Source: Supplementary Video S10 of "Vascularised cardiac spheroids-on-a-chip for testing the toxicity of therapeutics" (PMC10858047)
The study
The authors make spheroids from human iPSC-derived cardiomyocytes, human cardiac endothelial cells and cardiac fibroblasts (4:2:1, about 3,800 cells plated per spheroid). They keep them in suspension in ultra-low-attachment wells, or embed them in microfluidic chips with a network of endothelial cells, and test how drugs affect their beating.

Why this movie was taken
It is a carrier control for the drug tests. It shows a spheroid in suspension, on day 10 of the experiment, filmed 3 min after adding the carrier alone (0.1% DMSO in medium, no drug). Companion videos were taken before and 120 min after the addition. The supplement's caption mentions injection in side channels, but the methods say suspended spheroids were treated in their wells. Bright field, 10X objective, no fluorescent marker; a single view. The methods give recording at 60 frames per second, but the playback timing of this file is uncertain. No clock or scale bar is visible in the frames shown.

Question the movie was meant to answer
Does the spheroid contract shortly after the carrier is added, and if so, how often and how regularly?

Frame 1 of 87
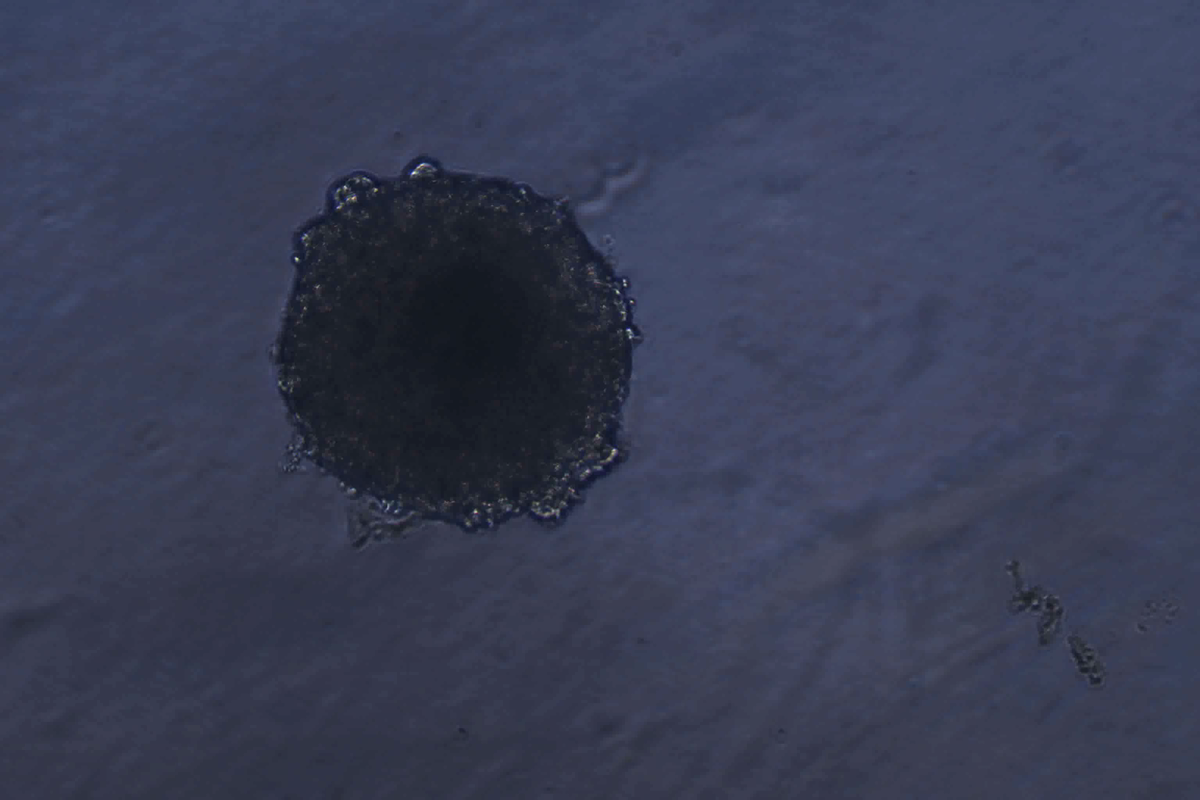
Cardiomyocytes, cardiac endothelial cells and fibroblasts have compacted here into one free-floating microtissue. Cell-cell adhesion and cortical tension round it up, because the ultra-low-attachment surface gives the cells nothing to spread on. It is nearly circular and too thick and dense for light to pass through its middle, so the dark centre reflects tissue depth and cannot by itself be read as a dead core. Rounded cells or blebs bulge from the rim, and loose material clings to its lower edge; these are probably poorly integrated or dying cells, though bright field cannot identify them or separate the three cell types.

In iPSC-derived cardiomyocytes generally, spontaneous depolarisation opens L-type calcium channels, calcium release from the sarcoplasmic reticulum activates the sarcomeres, and gap junctions spread the impulse so that the tissue shortens as a unit. Fibroblasts supply matrix that transmits this force, while endothelial cells add paracrine signals.

The test is whether this rhythm is running 3 min after 0.1% DMSO, a carrier expected to have little effect. The spheroid is structurally intact, with a largely continuous border, but a single frame cannot tell relaxation from contraction; inward movement of the rim in later frames would reveal a beat.

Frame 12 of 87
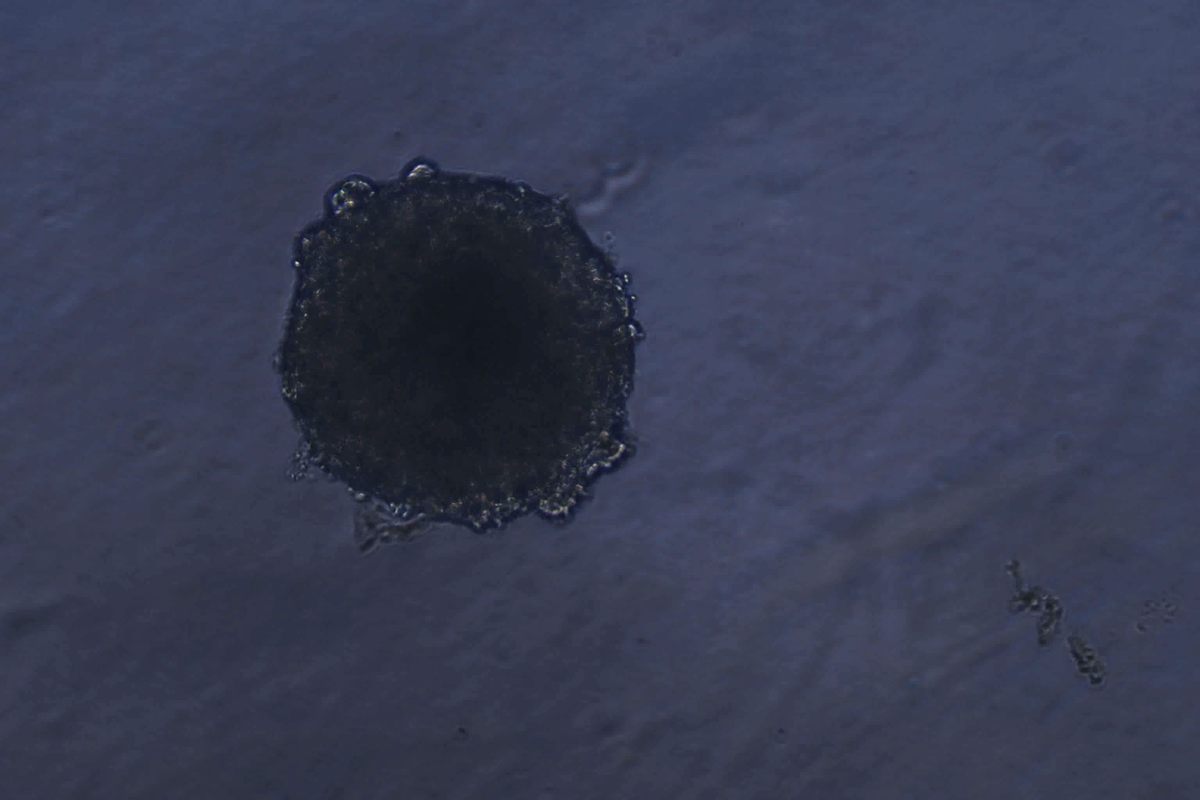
The spheroid is beating: it relaxes in the first few frames, rests, and starts to shorten again at frame 12. Between frames 1 and 4 the body widens by about 0.9% and loses a little height, and the speckled texture along its margin rearranges, as expected when cardiomyocytes let go of a contraction already under way at the start. From frame 5 to 11 that texture stays constant while the tissue turns slowly, by a little over one degree, as one cohesive body.

At frame 12 the width falls by about 0.6% in one step and the surface texture shifts back toward the pattern of frame 1. Steady turning cannot do this, because it carries the surface along without changing its dimensions or reversing. The background marks and the distant debris show no such jump, so it is not stage movement.

The likely cause is a new wave of calcium release reaching the sarcomeres, with cell junctions and matrix carrying the pull to the cells that do not contract. Bright field shows only the mechanical result. A release followed by another shortening would be needed to judge the rhythm.

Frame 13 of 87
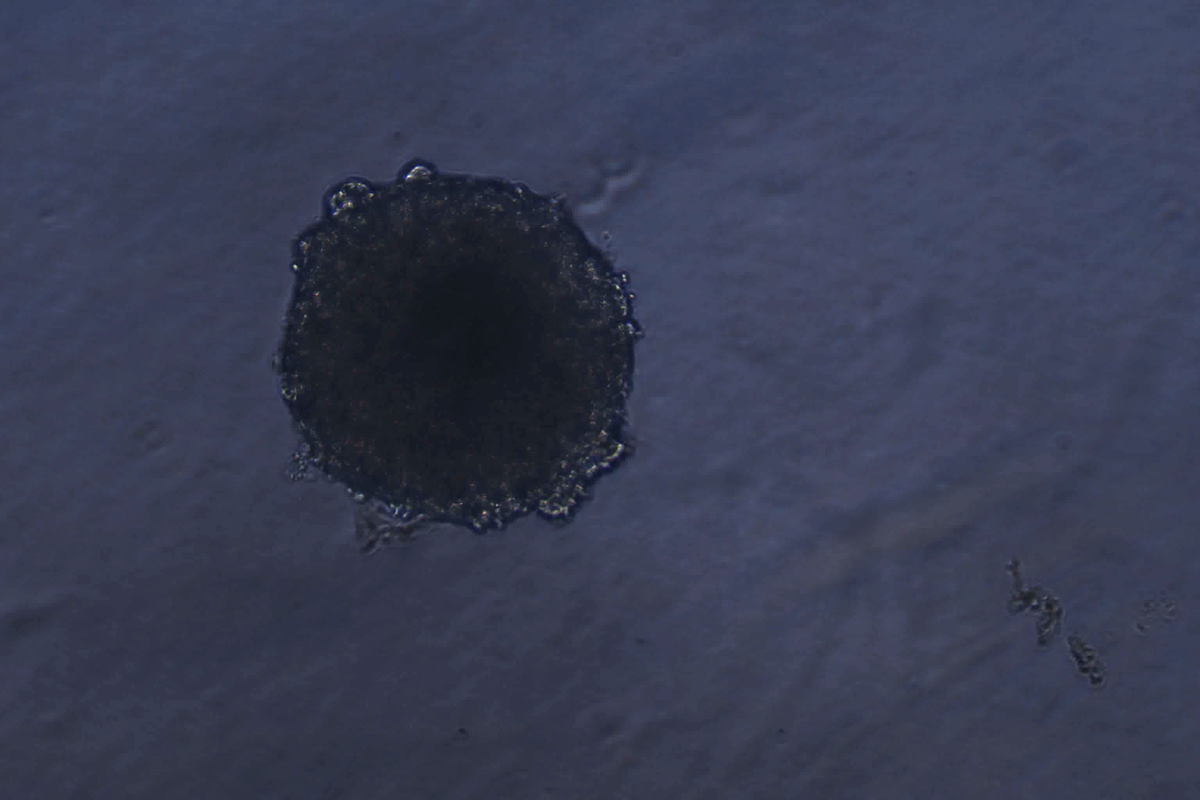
The cardiomyocytes continue the contraction that began at frame 12, and it is now near its peak. Relative to the resting state at frame 11, the body is about 0.9% narrower and about 0.6% taller. The upper and right-hand rims are pulled toward the rim that bears the large rounded cells, while the left and lower borders move little.

The outline loses only about 0.3% of its area. Muscle tissue is nearly incompressible, so shortening along one axis is taken up by lengthening along others, part of it probably toward or away from the viewer. The uneven pull suggests that contractile cells are not spread or aligned equally, or that some of the rim is stiffer; bright field cannot tell which.

The texture at the margin now closely resembles that of frame 1, although the tissue has meanwhile turned about two degrees. This suggests that the spheroid was contracted when the recording opened and is now in that state again. Background structures do not move with it. The next step to look for is relaxation back to the resting width.

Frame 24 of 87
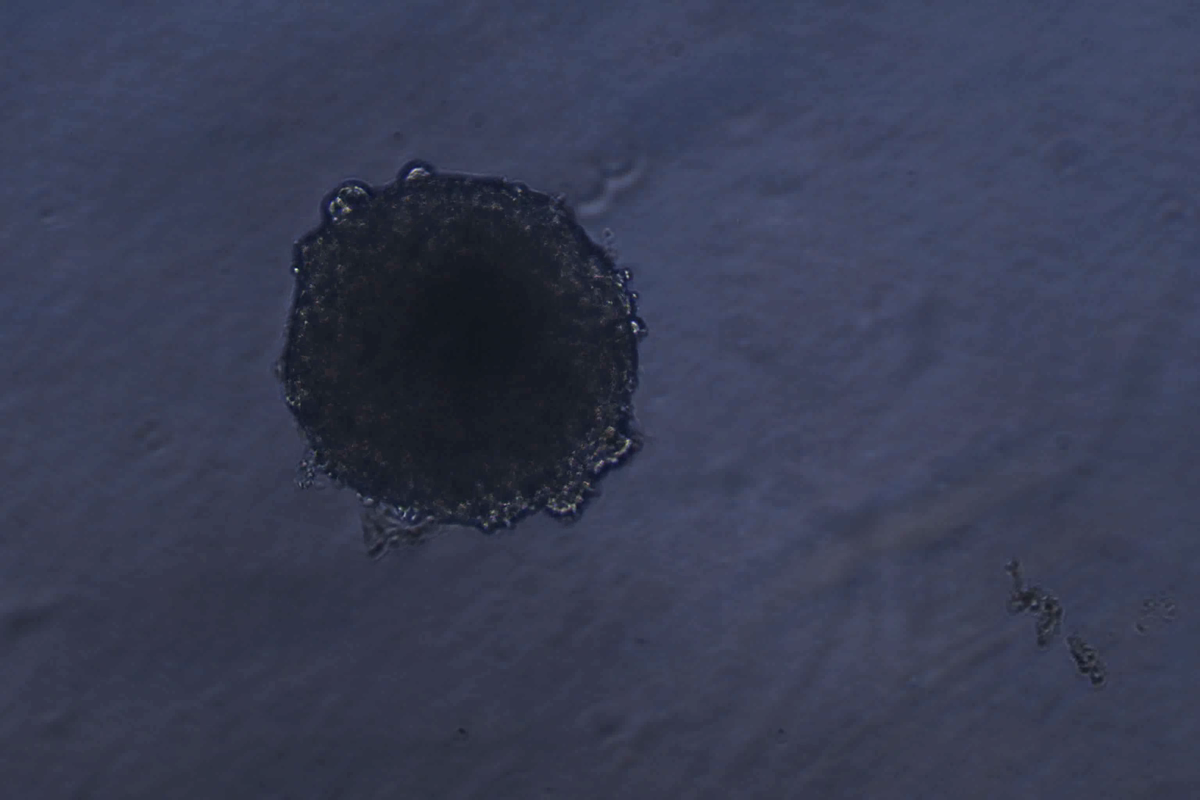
The spheroid completes its first full beat of the recording and begins another. Shortening holds to about frame 15, then the tissue releases by frames 16-17: the right rim moves outward, the body widens, and the surface texture switches back to its resting pattern. By frame 17 the width is within about 0.1% of its value before the beat, so the deformation is elastic and fully recovered. This fits cardiomyocytes relaxing as calcium is pumped back into stores while stretched matrix springs back.

The contracted state lasts about four frames, and rest follows from about frame 17 to 23. During that rest the tissue keeps turning, by about one degree, with no change in shape. The turn is therefore a second, separate motion that continues when the muscle is quiet, and it explains why the rim does not come back to exactly the same place after a beat.

At frame 24 the width starts to fall and the texture to change again. This second onset comes 12 frames after the first, the earliest sign of a rhythm.

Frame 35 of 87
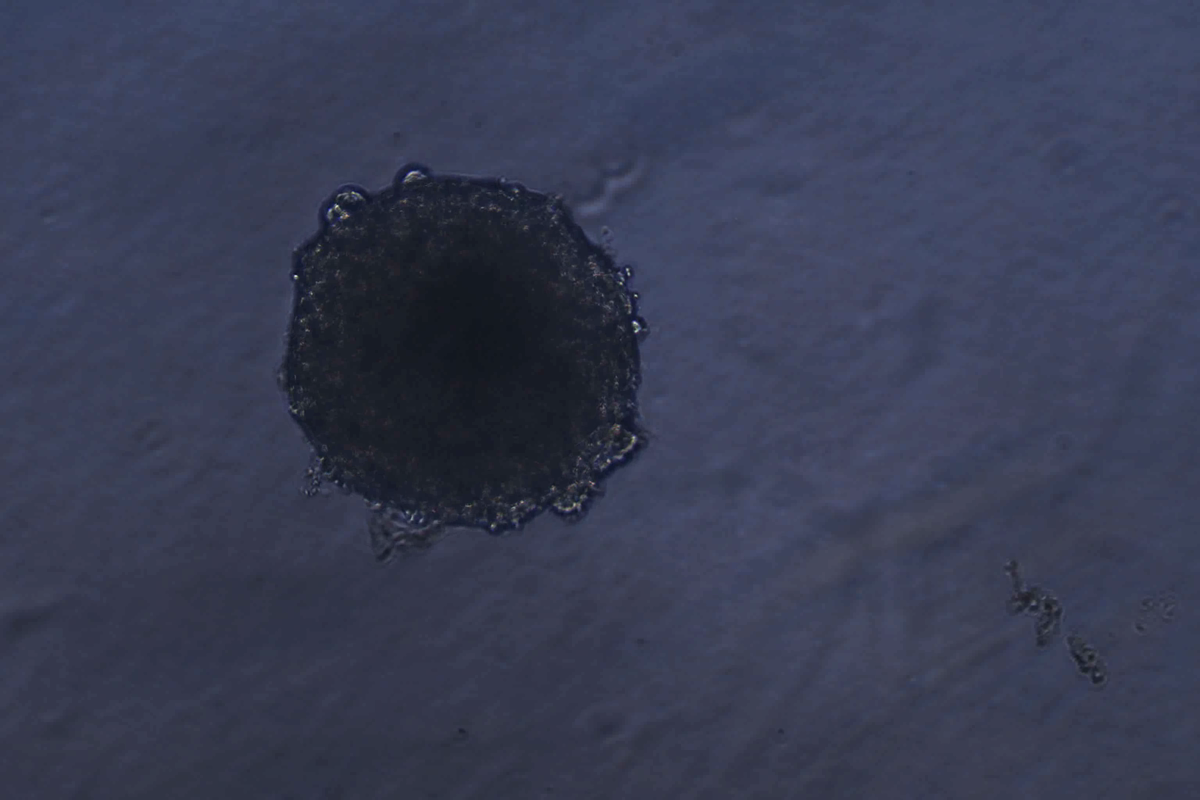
The spheroid makes a clear second beat, the same in form as the first. The shortening begun at frame 24 reaches about 0.9% of body width by frame 25 and holds to frame 27; the tissue releases at frame 28. The right rim swings outward again, and the marginal texture flips from its contracted pattern to its resting one. By frame 29 the width is back within about 0.05% of its resting value.

The two releases, at frames 16 and 28, are 12 frames apart, as are the two onsets. The whole visible margin changes state together within one or two frames, so activation probably spreads quickly through electrically coupled cardiomyocytes. Gap junctions would normally do this, although the movie cannot show them.

From about frame 29 to 35 the muscle is quiet while the tissue turns a further degree in the same direction. The rounded cells, rim clumps and hanging material keep their places on the body. Turning at this pace during rest shows that it does not need a contraction to drive it.

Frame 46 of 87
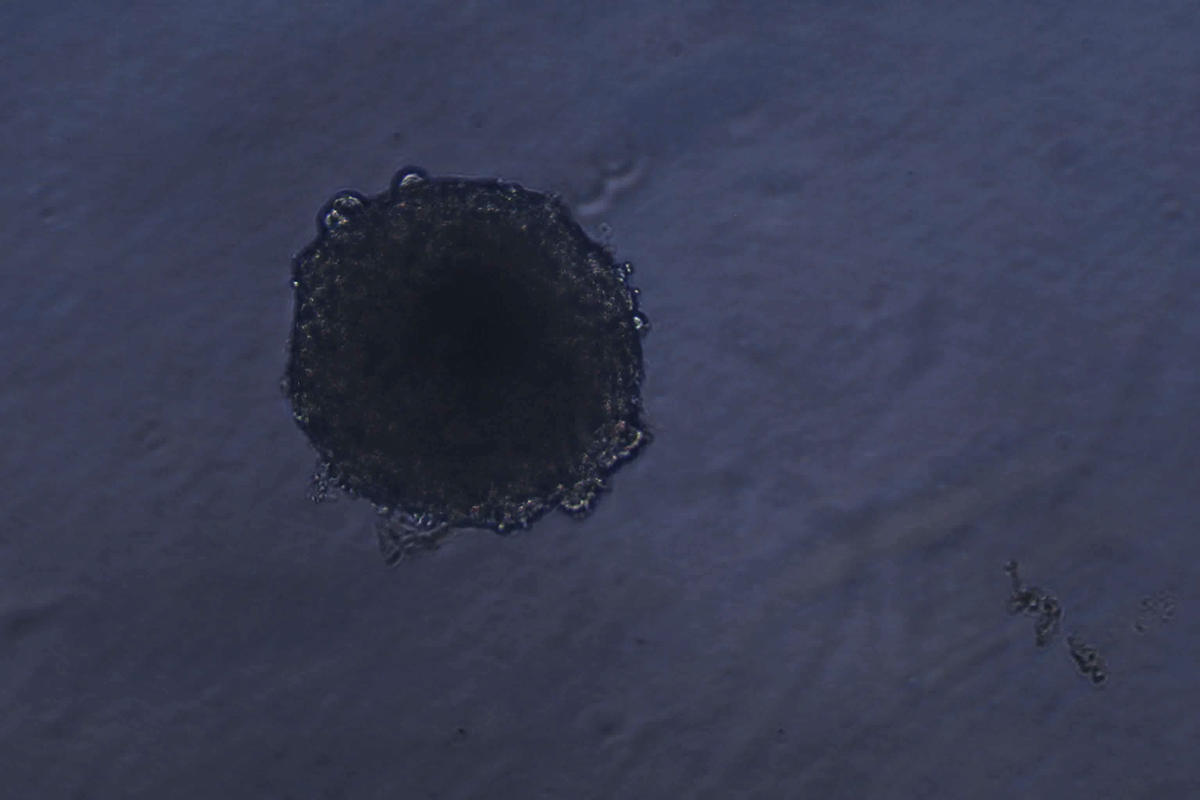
The spheroid contracts a third time and relaxes again, on schedule. Shortening starts at frame 36, 12 frames after the previous onset, and is greatest near frame 38, when the body is about 0.8% narrower and 0.5% taller than at rest. Release follows by frame 40, again 12 frames after the one before. The width then returns within about 0.02% of its earlier resting value.

The amplitude is close to that of the two earlier beats, and the same upper and right-hand rims move most. Repetition of the same regional pattern suggests that one stable arrangement of contractile tissue is being activated each time, rather than different groups of cells firing in turn. A common pacemaking site is likely, but calcium or voltage imaging would be needed to locate it.

Between frames 41 and 46 the muscle rests and the body continues its slow turn. Rim cells and attached material stay in place, so adhesion withstands both the beating and the turning.

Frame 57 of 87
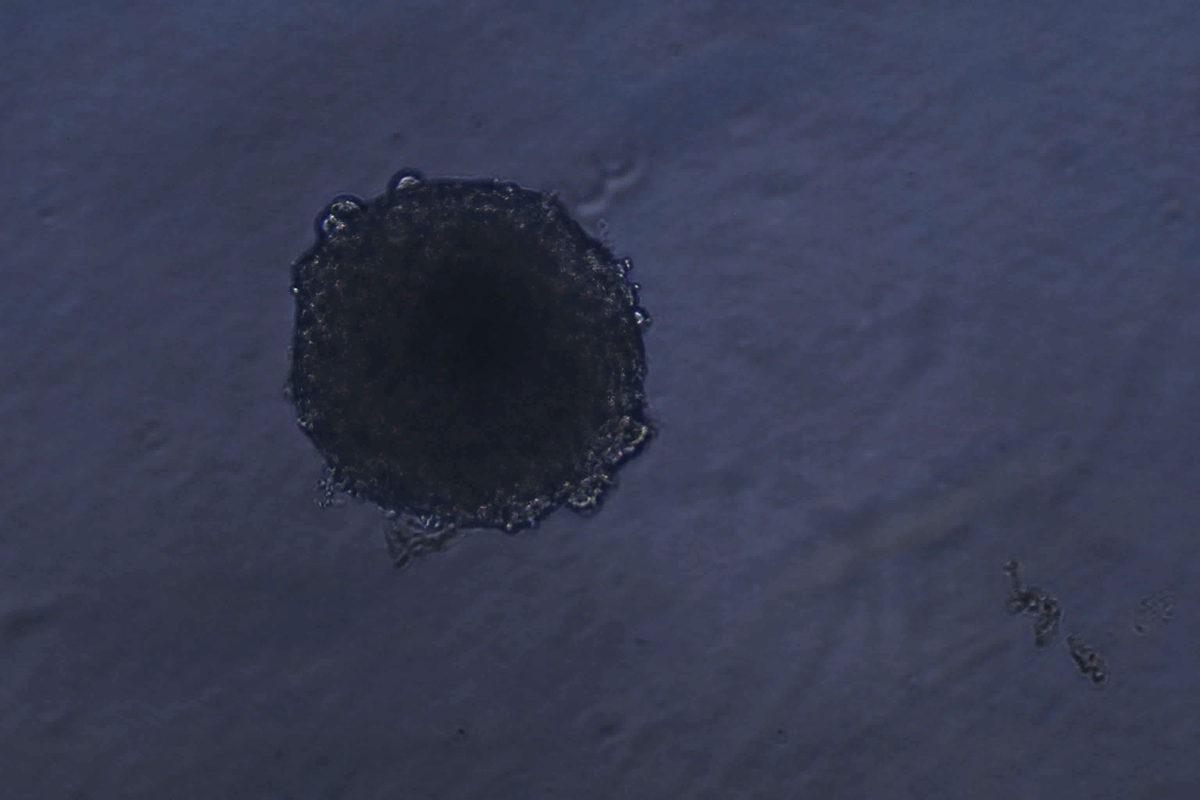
The spheroid produces its fourth contraction from onset to release. The body begins to shorten at frames 49-50, is about 0.8% narrower by frame 50, remains contracted through frame 52, and is released by frame 54, with the width recovered to within about 0.05%. Onset and release each come about 13 frames after the previous ones. The extra frame does not by itself mean a slower beat, because about one stored frame in four merely repeats its neighbour, which blurs timing by about a frame.

From frame 54 to 57 the tissue is relaxed and turns on slowly, carrying the rounded cells, the lower-right clumps and the hanging material with it. None of these visibly loosens or changes in texture.

The cardiomyocytes are therefore cycling between shortening and rest with nearly constant amplitude, 3 min after the carrier. The contracted phase takes roughly a third of each cycle, leaving a longer rest in which calcium stores can recover. That role of rest is known from cardiac muscle generally and is not measured here.

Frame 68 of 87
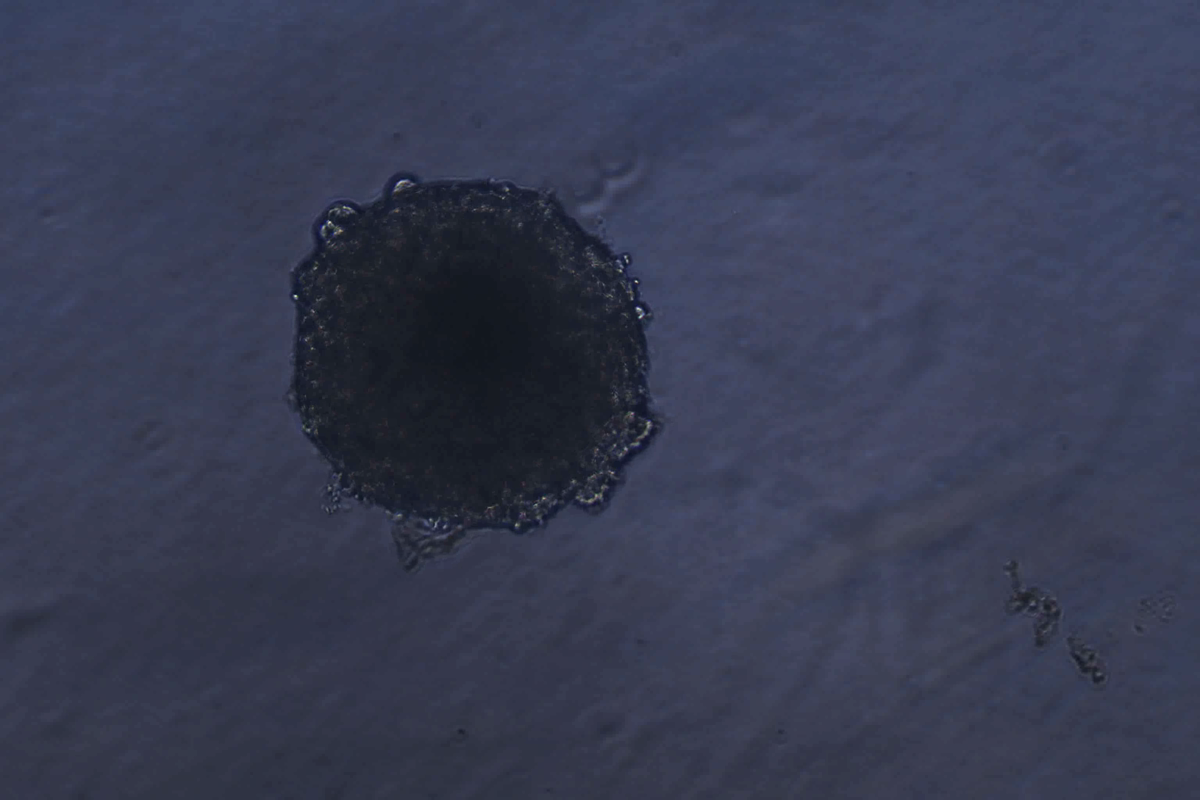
The spheroid makes a fifth complete beat. Shortening begins at frame 61, reaches about 0.8% of body width by frame 62, persists to about frame 64 and is released at frame 65. The interval from the previous onset, and from the previous release, is about 12 frames. By frame 66 the width matches its value before the beat, so recoil is full.

The contracted and resting surface textures alternate as before, and the upper and right-hand rims again make the largest excursions. No beat is missed and no extra small contraction appears between the main ones, which argues against fibrillation-like activity or competing rhythms over this short stretch.

The slow turn, about two degrees per beat interval, continues through the rest before and after the contraction at a similar pace. A body ratcheted round by its own beats should turn mainly while contracting, so gentle movement of the medium is the more probable cause. Rim clumps and hanging material remain attached.

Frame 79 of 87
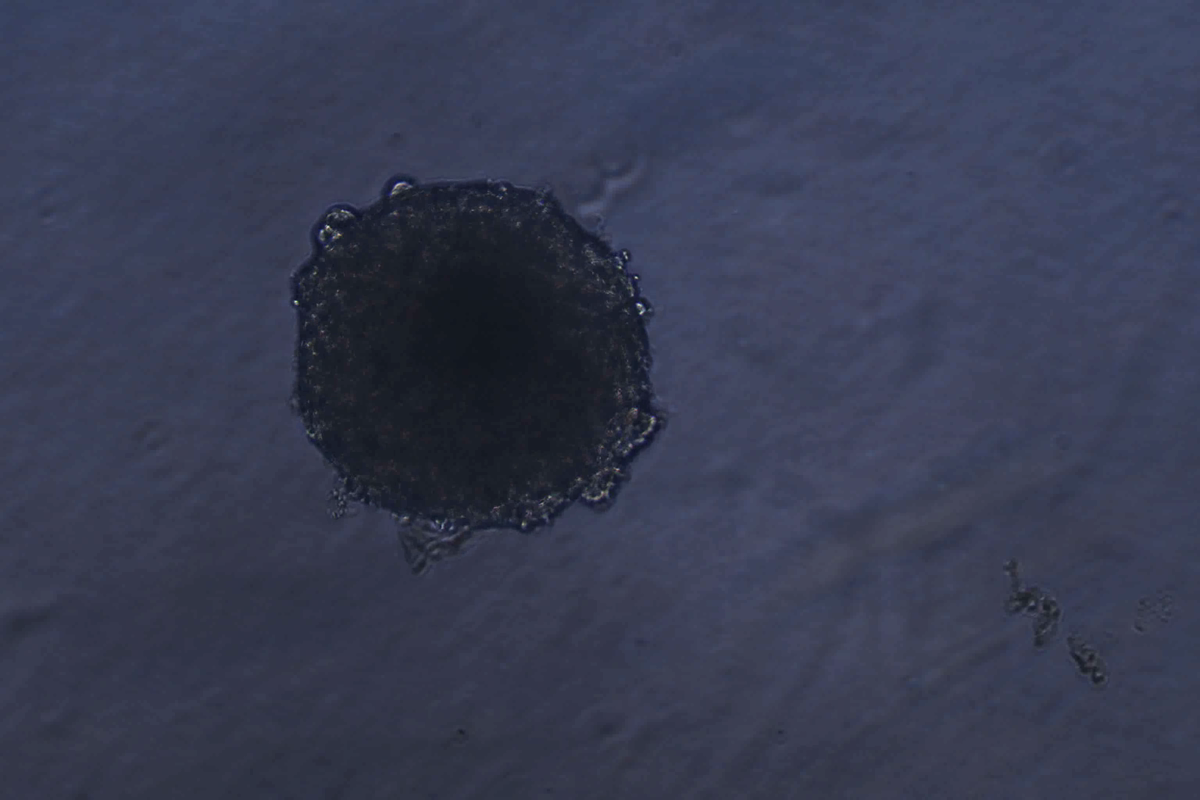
The spheroid completes a sixth beat. The body starts to shorten at frame 73, is about 0.9% narrower by frame 74, and is released at frame 77, in step with the earlier beats at about 12 frames. Width recovers to within about 0.05%, and the resting surface texture returns by frame 79. The amplitude has not faded from the first complete beat, so contraction is sustained within this clip.

The slow turn continues as a separate motion. The same rim cells stay in view and circle the centre, so the tissue mostly spins about the viewing axis rather than rolling. The brief changes in marginal texture with each beat come from the tissue deforming and perhaps tilting slightly, whereas the turn carries that texture round unchanged. Gentle swirl left by adding the carrier would probably cause the spin.

The spheroid remains one cohesive tissue: adhesions and matrix transmit repeated contractions without visible detachment of the rounded rim cells or hanging material.

